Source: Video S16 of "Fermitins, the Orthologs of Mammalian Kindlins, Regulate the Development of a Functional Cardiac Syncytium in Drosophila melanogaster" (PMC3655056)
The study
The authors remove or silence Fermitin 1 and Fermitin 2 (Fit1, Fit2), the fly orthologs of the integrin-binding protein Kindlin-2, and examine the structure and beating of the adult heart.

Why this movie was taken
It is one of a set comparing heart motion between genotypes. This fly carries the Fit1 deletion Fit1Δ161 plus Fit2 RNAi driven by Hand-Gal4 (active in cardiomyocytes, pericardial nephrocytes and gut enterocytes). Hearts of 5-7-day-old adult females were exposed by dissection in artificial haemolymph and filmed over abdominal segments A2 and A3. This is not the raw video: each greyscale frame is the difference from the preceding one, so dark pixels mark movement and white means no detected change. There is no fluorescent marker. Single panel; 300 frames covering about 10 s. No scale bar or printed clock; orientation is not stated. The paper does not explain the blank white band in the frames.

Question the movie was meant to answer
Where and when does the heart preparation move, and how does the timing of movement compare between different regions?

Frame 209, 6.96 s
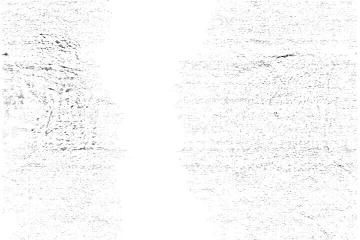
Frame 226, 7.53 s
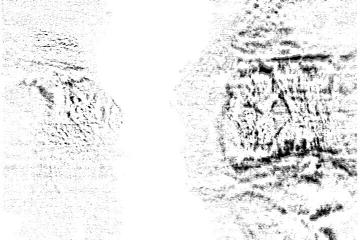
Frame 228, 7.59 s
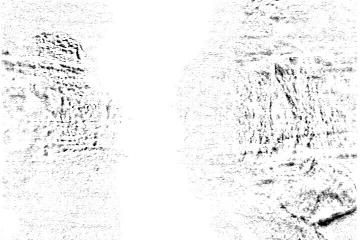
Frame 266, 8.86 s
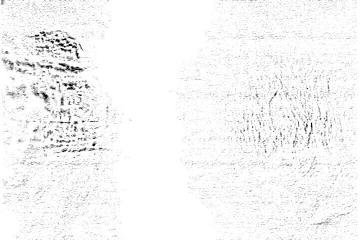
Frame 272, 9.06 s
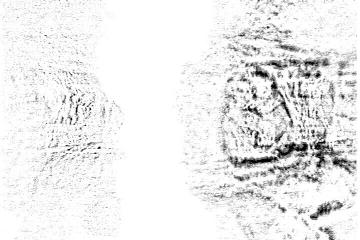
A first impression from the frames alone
First region repeatedly starts about 0.13 s after the neighbour narrows: possible conduction in the reverse direction. Neighbour narrowings at 5.89, 6.32, 6.76, 7.42 and 9.57-9.60 s are followed by first-region onsets at 6.02, 6.45, 6.89, about 7.53 and 9.70 s, a lag of roughly 0.10-0.14 s each time. Note 10 called the phase shifting, but after the early 6.02 s beat the two are locked for three cycles. If the neighbour captured the first region at 6.02 s, that also explains why this beat came only 0.23 s after the last. Inference: impulses, or mechanical triggering, may sometimes travel from neighbour to first region. Counter-examples are the narrowings near 3.58 and 8.09 s, with next onsets about 0.3 s later. In a 1:1 lock the leader is ambiguous, since the first region also precedes the neighbour's widening by about 0.18 s.

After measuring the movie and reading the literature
Heart halves out of step; reverse triggering unproven
In one fly heart lacking both Fermitins, 7 of 14 right-side beats were followed 0.10-0.20 s later by a left-side beat, but in 4 of those 7 the left beat came about when its own rhythm predicted, so the movie does not show that the right side triggers the left.

The test that would settle this, pacing one region while watching the other, cannot be done on a movie, and no second fly of this genotype was available. The substitute, asking whether a right beat advances the next left beat, does not show triggering: 3 of 7 left beats that followed a right beat by 3-6.2 frames were premature, against 4 of 18 others (Fisher p = 0.36; shift test p = 0.07).

Two stretches of heart are visible, separated by a dark band in the raw film. The reader saw the left stretch start about 0.13 s after the right narrows. Video S15, the raw clip, confirms all five pairs, with lags of 4.0-5.4 frames, whatever onset threshold is used. They are a selection: of 14 right beats, 7 are followed within 3-6 frames and 7 only after 10-13 frames.

In three of the five pairs the left interval was about 13 frames, its usual interval without right beats. For right beats late in the left's cycle, an independent left clock predicts a lag of 4.6 frames; 4.4 was observed.

Several measurements count against independence. The lags are tighter than expected (p = 0.045, or 0.007 for the reader's set, both chosen after the fact). All five late right beats were followed. Six of seven premature left beats lie close to a right onset, more than shifting predicts (p = 0.002). But the right led in three and the left in three, so this suggests coupling or a shared driver, not a direction.

Within the right stretch, direction is visible. Eleven of 15 beats began at the end far from the left stretch, and four had the opposite slope; the sign held at three thresholds, although the differences are below one frame. Those four began within 2.6 frames after a left beat, without prior widening. Nine isolated beats of the other kind were preceded by widening. I infer, without a test, that many right beats start beyond the field. Passage across the dark band is not seen.

In three movies where both halves could be timed, beats were one to one with offsets of a frame or less. One, S3, is a silenced genotype, so silencing does not always produce this.

The paper reports lost synchrony as R² and wide cardiomyocyte spacing, and states that fly hearts contract either way; I found no lag or leader described. Two weakly coupled rhythms with unresolved direction fit best (about 55%); occasional right-to-left triggering remains possible (about 25%; the full two-way version about 20%).

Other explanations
A. Beats beginning off-screen on the right sometimes trigger the left after about 4-5 frames (about 25%, electrical and mechanical together). For: 11 of 15 right beats start at the far right end; the left followed 5 of 5 late-diastolic right beats; tight lags; two advanced beats; right beats with long lags mostly fell just after a left beat, as refractoriness would give. Against: 4 of 7 followed beats show no clear advance; the reset test is not significant (3 of 7 against 4 of 18, p = 0.36); events were selected; the spread is below one frame and is measured within the right region only.

B. Mechanical triggering, as a part of A (about 5 of the 25%). For: the left region's margin moves with right contractions. Against: passive dragging explains that movement; no direct test.

C. A common off-screen driver (about 12%). For: in 4 beats right widening and left onset fell within about 1.2 frames (29.4, 106.9, 176.9, 242.3); 6 of 7 premature left beats lie near a right beat. Against: 16 of 26 left beats had no right onset from 0.6 frame before to 3.1 frames after.

D. Left drives right with a 7-9 frame delay (about 5%). For: lags 8.8, 8.4, 6.9, 8.0. Against: offsets of one frame or less in 3 of 3 timed movies; these four right beats start at the far end.

E. Relaxation mistaken for contraction in difference frames, or another artefact (about 3%). Against: raw frames and four thresholds confirm 5 of 5 pairs.

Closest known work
Nearest paper opened: PMC3655056 (source, passages and figures). Same: loss of synchrony between heart regions in this genotype, and the statement that fly hearts contract in either direction. Left as new: only the beat-by-beat timing in one recording, with two kinds of right beat and 7 of 14 right beats followed by the left in 3-6 frames.

PMC6725498 (Dulcis and Levine 2005): tried, not in the open collection. Its title, in the reference list of PMC5459509, states that glutamatergic innervation initiates retrograde contractions in adult Drosophila; by title it concerns retrograde beating in adult flies, not segments beating out of step. I could not check whether it reports lags.

Opened by keyword: PMC5459509 (fly seizure/KCNQ; only reference-list matches), PMC4032615 (integrin-linked kinase; no match for asynchrony or conduction), PMC7259718 (CAP; passages on integrin adhesion and arrhythmia, no inter-segment lag).

Abstract openings only: PMC2944847 (mosquito heart waves alternate direction), PMC517946 (interaction of asynchronously beating cultured cardiac cells), PMC8313529 (mechanical communication between cardiomyocyte aggregates).

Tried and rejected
Whole-region intensity of the difference movie gives two humps per beat and cannot separate contraction from relaxation; replaced by raw frames. A first widening measure was contaminated by recovery from the previous beat. The second tracks tissue at the lower right, not the heart edge alone; its amplitudes are not used as heart widening, and it is unreliable for right beats 228.9 and 294.1. My earlier statement that premature left beats do not need the right was too strong: only 1 of 7 (215.2) has no right onset nearby. My first comparison of left intervals (p = 0.62) left out two intervals with early right beats; the fuller set gives p = 0.23. A phase-correlation script failed on a library argument and was rerun.

